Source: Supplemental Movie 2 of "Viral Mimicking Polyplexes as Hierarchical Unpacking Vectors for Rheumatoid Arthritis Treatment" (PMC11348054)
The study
The authors build nanoparticles called CKS polyplexes, a cationic nanogel core loaded with the drug cyclosporin A inside a hyaluronic acid shell meant to bind CD44, and test them in cells and in mice with collagen-induced arthritis (CIA).

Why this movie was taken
It is part of the test of where the polyplexes go in the living animal. CKS labelled with the near-infrared dye Alexa Fluor 750 is injected into the tail vein and followed by near-infrared fluorescence imaging. By the supplement's list this is the normal (non-arthritic) mouse; Movie 1 shows a CIA mouse. Nothing in the frames confirms which animal it is. Single panel: greyscale view of the rear of one mouse, tail pointing down, with dye fluorescence overlaid in false colour (blue to cyan in the frames seen). No colour scale, clock or scale bar is visible; frame interval and total duration are not given for the movie (the related figure covers 0 to 2 h).

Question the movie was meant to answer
After injection, where does the polyplex fluorescence appear in a normal mouse, including the joints, and how does it change over time?

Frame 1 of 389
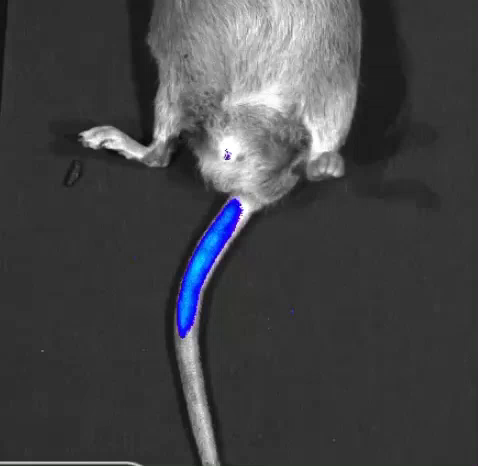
The mouse's circulation is the system here: a lateral tail vein drains toward the trunk and the heart, which pumps blood through the lungs and then out along arteries to organs and hind limbs. Polyplexes injected into that vein should travel the same route. Whether they stay in a joint depends on how leaky its vessels are and on which cells can bind the hyaluronic acid shell through CD44. In arthritis, inflamed synovium typically has leaky vessels and many CD44-rich activated macrophages and fibroblasts; a healthy joint has much less of both, so a normal mouse tests how much signal appears without inflammation. Liver and spleen, which usually capture many circulating nanoparticles, are not readily assessed in this rear view.

At this moment, the detectable Alexa Fluor 750 is concentrated in the tail. It fills a continuous stretch from mid-tail to the base, skewed to one flank, as expected for a lateral vein carrying dye toward the body; the dark distal tail suggests that injection was near the lower end. Dye held in the vein wall or leaked around it could look similar. Neither hind paw nor ankle shows signal above the display threshold. The speck near the perineum lies on a bright reflection, so I would not read it as delivery.

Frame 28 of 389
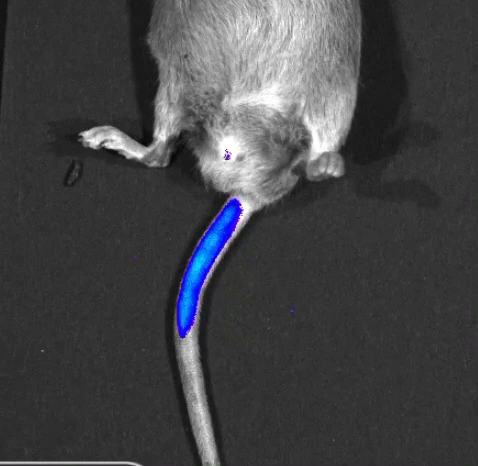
The tail's dye distribution did not visibly change over this interval: its ends, its brightest middle stretch and its skew to one flank are all the same, and neither hind paw nor ankle rises above the display threshold. A bolus moving freely in an open tail vein would normally be carried off by blood within seconds. If real time passed here, the steady signal would therefore favour polyplexes held in or around the vein, by slow flow, adhesion to its wall or leakage into nearby tissue, over a passing bolus. But the frame interval is unknown, and the near-identical pattern could be one exposure repeated over many movie frames, so I would not infer retention yet.

The signal's stop at the tail base need not mark a block. The draining veins probably run deeper there, beneath tissue and fur that weaken the emitted light, so polyplexes could already be circulating at levels too dilute to show.

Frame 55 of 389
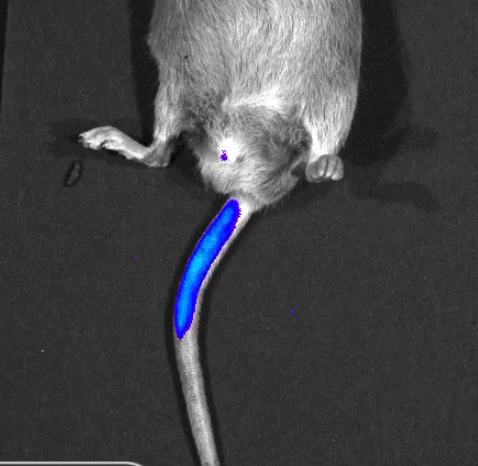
The polyplexes still occupy the same length of tail, and they now appear to have stayed there across at least two separate exposures. The tail and rump shifted slightly once, early in this interval, then held still. The labelled stretch moved with the tail and kept its ends, its brightest middle and its skew to one flank. That argues against my earlier concern that the steadiness might be only a single repeated image. It modestly favours dye held in or around the vein, or slow drainage, over a freely passing bolus, although the gap between exposures is unknown and could be short.

The small shift is probably breathing or a settling of tail posture, and dye transport need not be involved. The perineal speck moved with the body but also roughly doubled in area in that step, while the tail did not brighten. Weak dye in thin skin or urine could do this, but a speck this close to the display threshold, lying on bright glare, can change its area with a small movement. Neither hind paw nor ankle shows signal, so no joint accumulation is detectable yet.

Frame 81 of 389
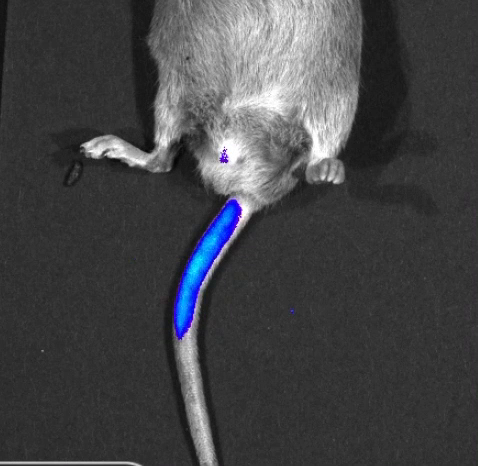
The polyplexes remain along the same length of tail, but their signal there has risen. In a single new exposure early in this interval the brightest middle grew by roughly 70% in area, while the two ends stayed at nearly the same levels. Washout through an open vein should dim it, so this supports dye lingering in or around the vein. The rise itself could come from dye spreading toward the skin, from crowded dye becoming less quenched as particles loosen, or from a more sensitive exposure; the off-body speck did not strengthen, which makes the last less likely.

In that step the hind limb on the injected side dropped at the heel, probably a muscle twitch or postural settling, and neither paw nor ankle gained detectable dye. Blood may still be carrying polyplexes through these limbs below the display threshold.

The perineal speck also grew again, extending a little toward the trunk, then stayed constant. My reading of it as reflection is therefore less secure: thinly furred skin could let weak dye signal through, or free dye shed by the polyplexes could reach the surface in urine. But the patch still sits on the glare, and small steps near threshold cannot establish delivery or excretion.

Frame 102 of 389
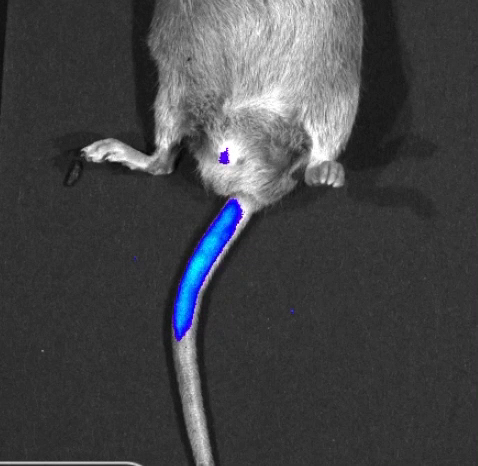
The polyplexes are still held along the same length of tail, and in a single step early in this interval the tail signal rose again: the brightest middle stretch widened by about half and the ends barely moved. Simple washout through an open vein should dim it. Two successive gains fit dye seeping out of the vein toward the skin, or crowded dye molecules becoming less quenched as particles disperse. A change in exposure or display scaling remains possible: one faint off-body speck became clearer in the same step, but the other did not strengthen.

The perineal patch filled in at that step too, its third successive gain. Fixed glare alone explains this trend less well, so weak dye in blood perfusing thin skin, or in urine, becomes somewhat more plausible, though a threshold change would also enlarge it. Neither paw nor ankle shows detectable dye, so the joints still give no evidence of accumulation.

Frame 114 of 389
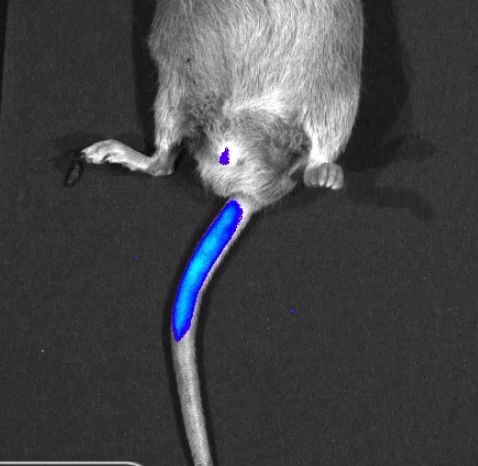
The polyplexes are still lodged along the same length of tail, and the injected side brightened slightly again: the strongest middle stretch is a little broader, while both ends stay at the same levels along the tail. No new off-body specks appeared this time, so a rise in display sensitivity is a little less likely than before, though a gain this small could still be exposure or the slight shift in tail posture. If real, it would fit dye spreading from the vein toward the skin, or loosening particles whose dye is less quenched, better than washout.

The perineal patch mainly changed its outline, with little growth, so its earlier upward trend is not clearly continuing, and reflection remains possible. Neither hind paw nor ankle shows detectable dye. Polyplexes reaching those joints in blood would have to be below the display threshold.

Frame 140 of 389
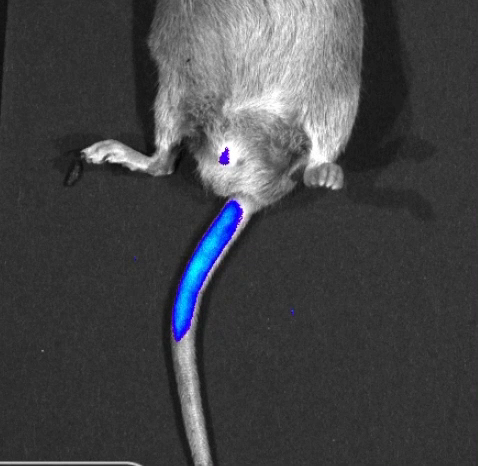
The mouse and the polyplexes show no new change, and this interval probably adds no independent time point. Fur, feet and tail keep exactly the same pose, which a breathing animal would be unlikely to repeat in fresh exposures, so the last exposure is most likely still being held. The unchanged tail signal therefore says nothing about whether the earlier gains are continuing or have stopped: dye seeping toward the skin and dye losing its quenching both remain open, and the case against washout rests on the exposures that differed from one another.

The unchanged perineal patch likewise neither supports nor weakens dye in urine or skin blood. Neither hind paw nor ankle shows detectable dye, but this repeats the last observation, so joint delivery is still undetected rather than excluded.

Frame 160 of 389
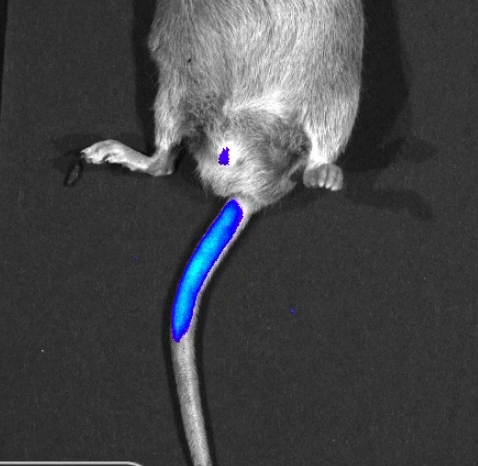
The polyplexes stay along the same length of tail, and their signal there rose again. A new exposure at the start of this interval enlarged the brightest middle by more than a quarter, well beyond the flicker seen within a held exposure, while the mouse barely moved. Posture is therefore a poor explanation. Dye spreading from the vein toward the skin, or loosening particles whose dye is less quenched, fits a rise without advance toward the trunk. A more sensitive exposure is less likely because the off-body specks did not strengthen, but it is not excluded. Material held in or around the vein still explains the pattern better than a bolus being cleared.

A faint point crosses the display threshold just beyond the distal end, too small to show dye creeping back toward the tail tip. The perineal patch also became somewhat larger, which fits slowly rising dye in skin blood or urine but does not separate it from reflected light. Both hind paws and ankles remain below the display threshold, so joint delivery is still undetected.

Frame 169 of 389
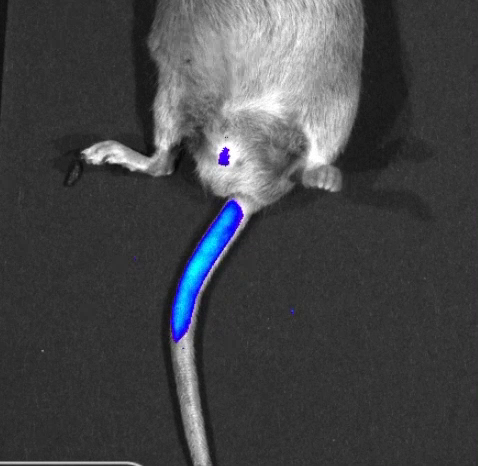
The polyplexes remain held along the same length of tail, with no visible washout and no advance toward the trunk. The brightest middle and both ends are essentially as before. The faint point just beyond the distal end has persisted and is slightly clearer, so it is less likely to be one-exposure noise. It could be a trace of dye left near the injection site or in a small side vein, but a single point cannot show backward spread.

The perineal patch has a slightly fuller upper edge, with two barely detectable points beyond it toward the trunk. Slowly rising dye in skin blood or urine could bring such spots over threshold, but so could a small increase in display sensitivity lifting weak reflected light. The off-body speck also persists, so points this faint need not be dye. Neither hind paw nor ankle has crossed the threshold, leaving joint delivery undetected.

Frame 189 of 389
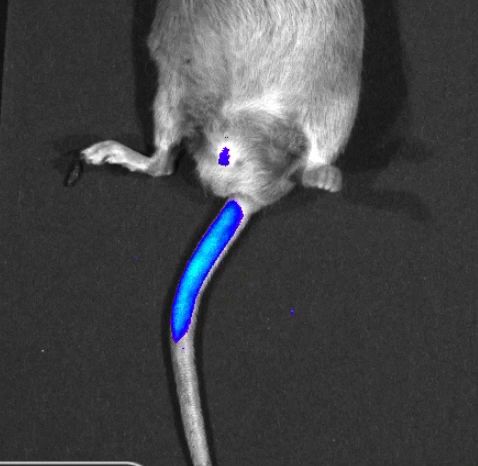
The mouse and the polyplexes show no new change, and the previous exposure is most likely still being held: the fur, feet and tail keep an identical pose, which breathing would probably disturb. The steady tail signal therefore adds no independent evidence about retention in or around the vein, and it does not mean that the earlier rise in brightness has ended.

For the same reason, the faint point beyond the distal end and the tiny points above the perineal patch cannot be read as stable dye or as a trend that stalled. Slowly rising dye in skin blood or urine is neither supported nor weakened here. Neither hind paw nor ankle crosses the display threshold, so joint delivery remains undetected, on the same observation as before.

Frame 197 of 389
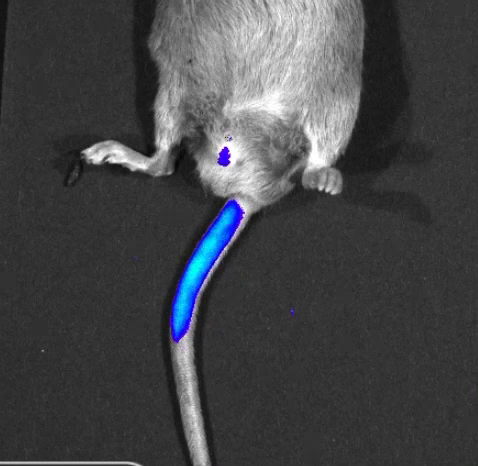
The polyplexes remain along the same length of tail, with no washout or advance toward the trunk, and the brightest middle grew again by nearly a tenth. Retention in or around the vein, with dye slowly spreading toward the skin or losing its quenching, remains the simplest reading. The faint point beyond the distal end has faded out in the same exposure, so my suggestion of trace dye near the injection site now looks weaker; threshold noise fits better.

The perineal region changed locally: the tiny points on its trunkward side became a small speckled cluster, while the main patch mostly altered its outline. A slightly more sensitive exposure could have lifted tail and cluster together, but it should not have removed the distal point. Dye in skin blood or a trace of urine is possible, though the hind foot on the opposite side from the injected vein also looks different, its toes now more distinct, so a small movement may have changed how fur and skin reflect light. Neither paw nor ankle shows detectable dye, leaving joint delivery undetected.

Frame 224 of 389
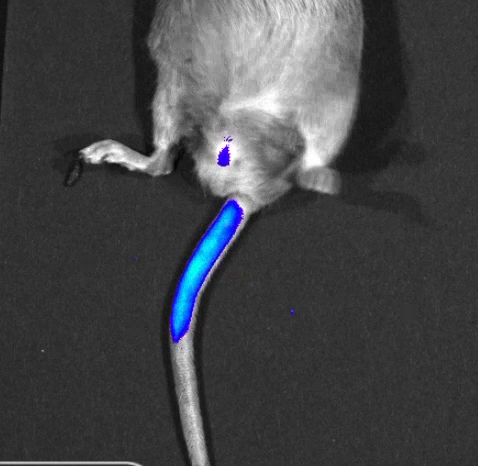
The polyplexes did not visibly redistribute. The labelled stretch of tail keeps its ends, brightest middle and skew, so this new exposure again shows neither washout nor advance toward the trunk, and retention in or around the vein remains the simplest reading.

The mouse itself probably moved while this exposure was collected: the trunk fur and the hind foot opposite the injected vein are smeared, while the other foot and the tail stay sharp. A breath or twitch fits better than general loss of focus, though video processing could add to the blur. The perineal patch narrowed upward toward the speckled cluster in the same step, so motion or altered reflection could explain its new shape without fresh dye in skin blood or urine.

The faint point beyond the distal end has returned, so my dismissal of it as noise was too firm; a fixed weak source hovering near threshold is possible. Neither ankle nor paw shows detectable dye, though blur makes the moved foot less informative.

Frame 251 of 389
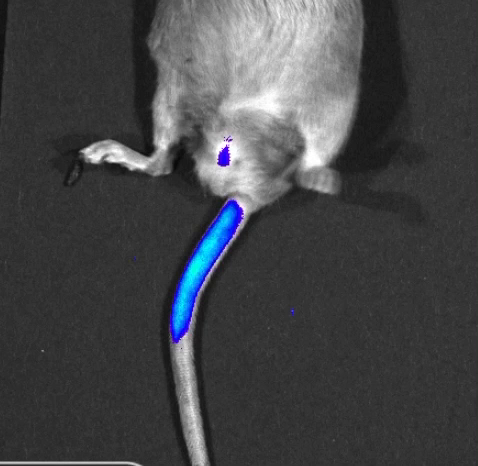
The mouse shows no new physiological change here, and this interval probably adds no independent time point. The foot opposite the injected vein keeps the same motion smear, which a fresh exposure of a breathing or twitching animal would be unlikely to reproduce, so a single exposure is probably being held across these frames. The unchanged polyplex signal in the tail, with the same ends and brightest middle, therefore neither strengthens nor weakens the case for retention in or around the vein. That case rests only on the earlier exposures that differed from one another.

For the same reason, the unchanged perineal patch and the persisting faint point beyond the distal end cannot be taken as stable dye in skin blood, urine or a side vein. Neither ankle nor paw shows detectable dye, but this repeats the last observation, so joint delivery remains undetected, with the smeared foot still less informative.

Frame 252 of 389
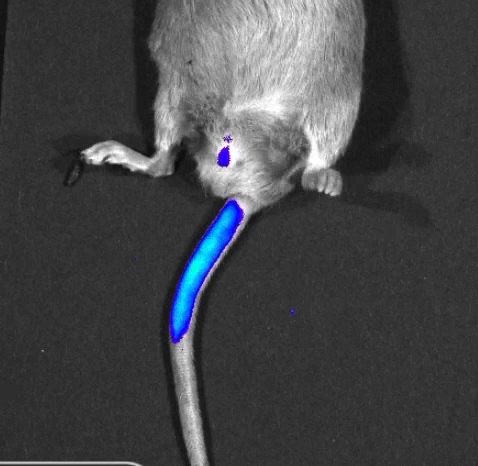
The mouse is lying still again, and this is a genuinely new exposure. The trunk fur and the toes of the foot opposite the injected vein sharpened in a single step, which supports the earlier reading that a breath or twitch had smeared one exposure that was then held over many frames.

Across that movement the polyplexes kept the same length of tail, brightest middle and skew to the injected side. This adds one independent observation against rapid washout and favours material held in or around the vein, although the elapsed time is still unknown.

The perineal patch lost its narrow upward taper in the same step, while the speckled cluster above it persisted with a slightly altered outline. Its shape therefore follows body movement at least partly, so the taper is no evidence of spreading dye, but a weak source in skin or urine is not excluded. The resharpened foot can be judged again, and neither paw nor ankle shows detectable dye.

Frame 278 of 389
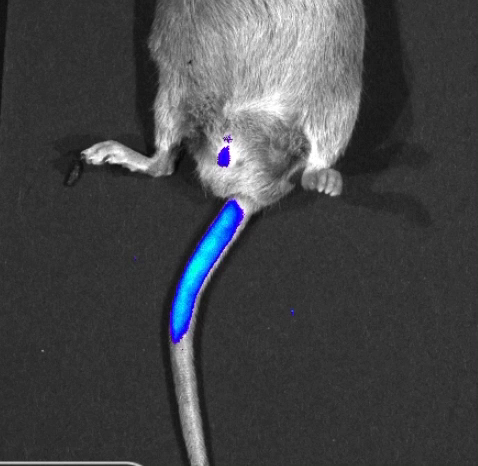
The mouse and the polyplexes show no visible change over this interval. The dye keeps the same ends, brightest middle and skew to the injected side, and the fur and toes also hold exactly the same pose. A breathing animal would probably show some slight difference between fresh exposures, so this is most likely the last exposure still being held. It therefore adds little to the earlier evidence against rapid washout, and retention in or around the vein still rests on the exposures that differed from one another.

The perineal patch and the speckled cluster above it are likewise unchanged, so they neither support nor exclude weak dye in skin blood or urine. Neither hind paw nor ankle crosses the display threshold. Joint delivery remains undetected, and polyplexes circulating through those vessels at low concentration could still be missed.

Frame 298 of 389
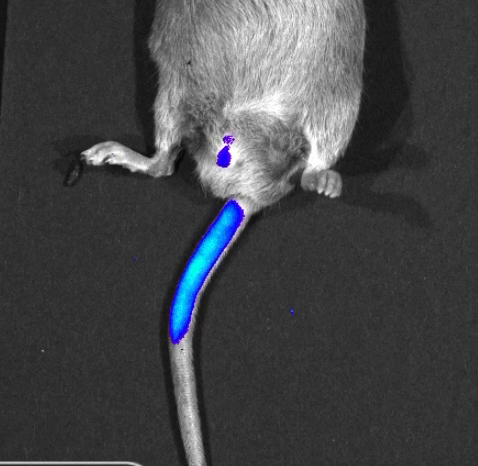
The mouse settled slightly in one step early in this interval, giving a new exposure that then appears to be held. The distal tail and the toes opposite the injected vein moved a little, probably through breathing or relaxing posture. The polyplexes moved with the tail and kept the same ends, skew and brightest middle, so this adds one more independent observation without washout or advance toward the trunk. Retention in or around the vein remains the simplest reading.

In the same step, the speckled perineal cluster filled in and the patch below sent a short neck toward it. The faint point beyond the labelled stretch also became clearer. Slowly rising dye in skin blood or urine could explain the perineal gain, but movement altering reflection, or a slightly more sensitive exposure, could do the same. At most a pinpoint appears on the paw of the injected side, too small to call dye, and neither ankle shows signal, so joint delivery is still not established.

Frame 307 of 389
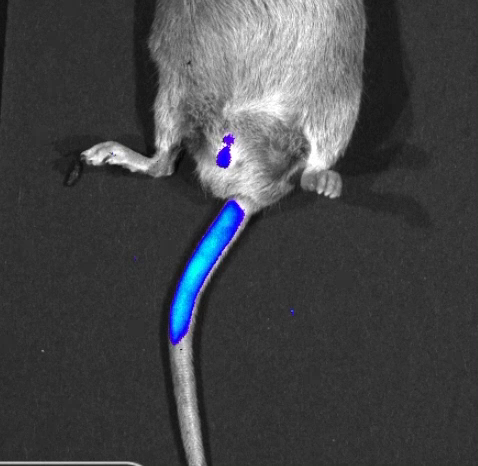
Weak perineal signal rose again while the mouse held almost the same pose, so movement altering reflection, which I favoured alongside slow dye build-up, explains this step less well. The speckled cluster filled in to a nearly solid spot and the neck joining it to the patch below thickened. Dye in blood perfusing thinly furred skin, or free dye shed into urine, would probably rise gradually like this. A general gain in exposure fits poorly, because the brightest middle of the tail became very slightly weaker and the two off-body specks barely changed.

The polyplexes keep the same length of tail, without advance toward the trunk. The small loss in the middle came with a small gain toward the distal end, which is too little to call washout; retention in or around the vein is still favoured.

On the injected-side paw, the earlier pinpoint grew into a few points. It could be trace dye in paw vessels or reflection near threshold. A single point has also appeared over the ankle on that side, too small to call dye, so joint delivery is still not established.

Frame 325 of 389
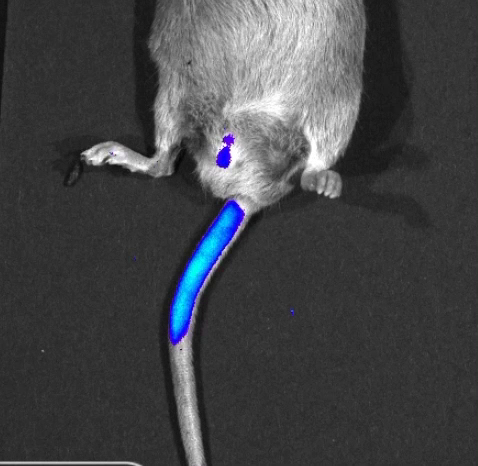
The mouse and the polyplexes show no new change: pose, tail signal and perineal patch all match the start of the interval, so the same exposure is most likely still being held. The steady tail therefore adds no independent observation on retention in or around the vein.

For the same reason, the perineal spot, its neck to the patch below and the faint point just trunkward of it have not been shown to stop growing; no fresh view was taken in which they could have grown. Dye in skin blood or urine may still be building.

The few points on the injected-side paw and the single point over the ankle are likewise repeats. Trace dye in foot vessels is possible, as is reflection near threshold. No patch forms over either ankle, so joint delivery is still not established.

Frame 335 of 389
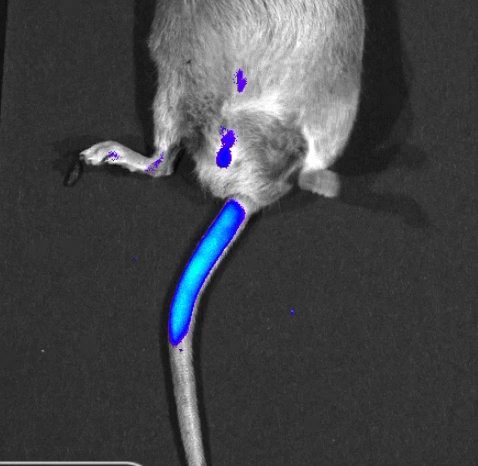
Alexa Fluor 750 is now probably reaching tissues beyond the tail in the blood. Weak signal crosses threshold at several separate sites: a speckled streak over the ankle on the injected side, where there had been a single point, a cluster where the paw had only a few points, and a new midline patch on the trunk. The perineal spot also merged more fully with the patch below. The tail's brightest stretch gained about a tenth and the two off-body specks became slightly brighter, so part of this may be a more sensitive exposure lifting sites that were already just below threshold. A gain that small would not obviously create the trunk patch from nothing.

The trunk fur and the opposite foot are smeared, probably by a breath or twitch, so altered reflection could also explain the trunk patch. The injected-side foot stayed sharp, making its gain harder to dismiss, and my earlier doubt about the paw pinpoint now looks too strong.

This is the first patch of signal at an ankle, but blood in thin skin could produce it without polyplexes entering synovium or binding CD44. The tail still holds most of the visible dye, so any release is partial.

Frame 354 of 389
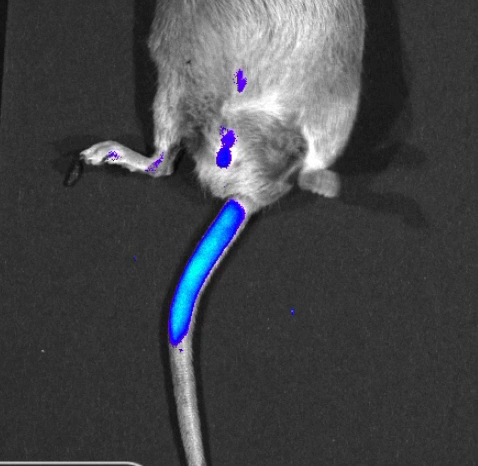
The mouse and the polyplexes show no new change here, and this is most likely the previous exposure still being held: the trunk fur and the opposite foot keep the same motion smear, which a fresh exposure of a living animal would be unlikely to reproduce. The tail's unchanged dye therefore adds no evidence on retention in or around the vein.

For the same reason, the unchanged signal at the ankle, paw and midline trunk does not show that dye stayed in those tissues. It still rests on one exposure, so my "probably" for blood-borne spread was somewhat strong. Dye carried in arterial blood should reach both hind limbs about equally, yet only the foot on the injected side shows it. The opposite foot's smear and different pose could hide weak signal, so this asymmetry is not decisive. Nothing yet separates dye in skin blood from polyplexes lodged in synovium.

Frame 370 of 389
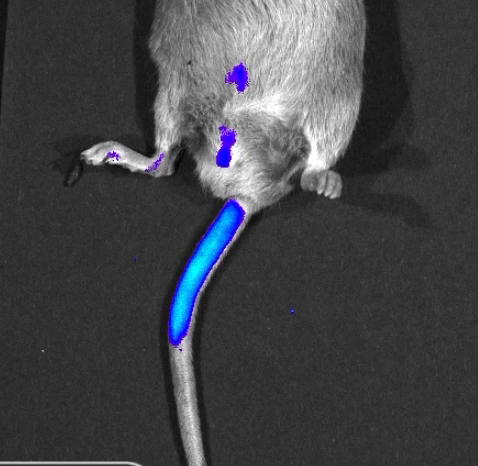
Dye is probably building up locally in the trunk. In one fresh exposure the midline patch more than doubled in area and strengthened, while the tail's brightest stretch weakened slightly, the ankle streak stayed the same size and the paw and perineal signals grew only a little. A general gain in exposure therefore fits poorly. The fur also sharpened as the mouse lay still, which makes my earlier suggestion that motion blur had created the trunk patch unlikely, though altered reflection could still affect its edges. The perineal and groin skin facing us suggests that this is the belly side, so dye collecting in the bladder is one possible source. Kidneys normally hold back particles above about 6–8 nm (PMC8537351), so urine signal would most simply imply shed dye or small fragments. Dye in gut or skin blood is also possible.

The injected-side ankle and paw signals have now persisted across two exposures, the second with a slightly dimmer tail, so a momentary rise in sensitivity does not explain them well. The opposite toes, sharp again, show none, but that ankle is largely hidden, so a left-right difference cannot be judged. Nothing shows entry into synovium, and the tail still holds most of the visible dye.

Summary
Blood should carry polyplexes from a tail vein to the heart and lungs, then through arteries to organs and limbs. Entry into joints would depend on vessel leakiness, and retention partly on cells whose CD44 binds hyaluronic acid. The movie holds only 14 evenly spaced exposures, each repeated for about 28 frames; the real time between them is unknown. Throughout, most visible dye stayed along the same length of tail, without washout. It did not stay constant: the brightest stretch grew about fivefold in area between the first exposures and the one at frame 280, mostly in steps at 58, 86 and 141, then levelled off with small ups and downs. The off-body specks did not follow this rise closely, so exposure alone is an unlikely cause. Material held in or around the vein, with dye spreading toward the skin or losing its quenching, fits best. A weak perineal patch, present from frame 1, grew at nearly every exposure, gaining a trunkward cluster at 197 that filled in by 307. A paw pinpoint in the exposure of 298 became a few points at 307, when a single point also appeared over that ankle. At 335 the injected-side ankle and paw and the midline trunk showed weak patches; at 363 the trunk patch more than doubled while the tail dimmed slightly. The frames after that repeat the last exposure. Some dye therefore probably left the tail, but its route and form are unresolved.

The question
The movie answers partly. Fluorescence appears mainly in the tail, then weakly in the perineum, midline trunk and one hind paw and ankle. This mouse, normal by the supplement's list, shows only late, faint signal over one ankle, without strong joint accumulation. In the companion CIA movie both hind paws already carry signal by the second exposure; one levels off early while the other keeps gaining to the end. That contrast agrees with the authors' reading, but the two movies show one mouse each, with different numbers of exposures and no visible scale, so it is not a measured ratio. Surface imaging cannot separate blood or skin dye from polyplexes in synovium, or intact particles from shed dye. Here the opposite ankle is largely hidden, so left and right cannot be compared.

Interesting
First, the tail signal rises when drainage should lower it, and it also brightens and widens in the CIA movie. Part of the dose may lie around the vein: in one rat PET study, leakage occurred in more than half of tail-vein injections, though never above 20% of the dose (PMC4635168). Dye spreading toward the skin would raise the signal, and so would dequenching: hyaluronan densely loaded with near-infrared dye is quenched until degraded (PMC6268354), though which component carries the dye here is unknown. I am confident of the rise, moderately confident of retention, and unsure of the cause. Tail sections stained for endothelium, with serial blood fluorescence and a sparsely labelled, unquenched control, would separate these.

Second, the trunk patch grew in one fresh exposure without matching gains elsewhere. This is probably the belly side, so bladder filling with shed dye or small fragments is possible, as is gut or skin signal. The growing perineal patch could then be urine; the same region becomes one of the strongest signals in the CIA movie. Confidence is low. Dissection imaging and size separation of urine fluorescence would distinguish them.

Third, the ankle and paw signals may reflect dye in normal vessels, or baseline uptake by CD44-bearing cells. Confidence in dye there is moderate; in cell uptake, low. Both limbs should be imaged in matched poses with a pre-injection baseline, then perfused and sectioned, comparing CD44 blockade and free dye.

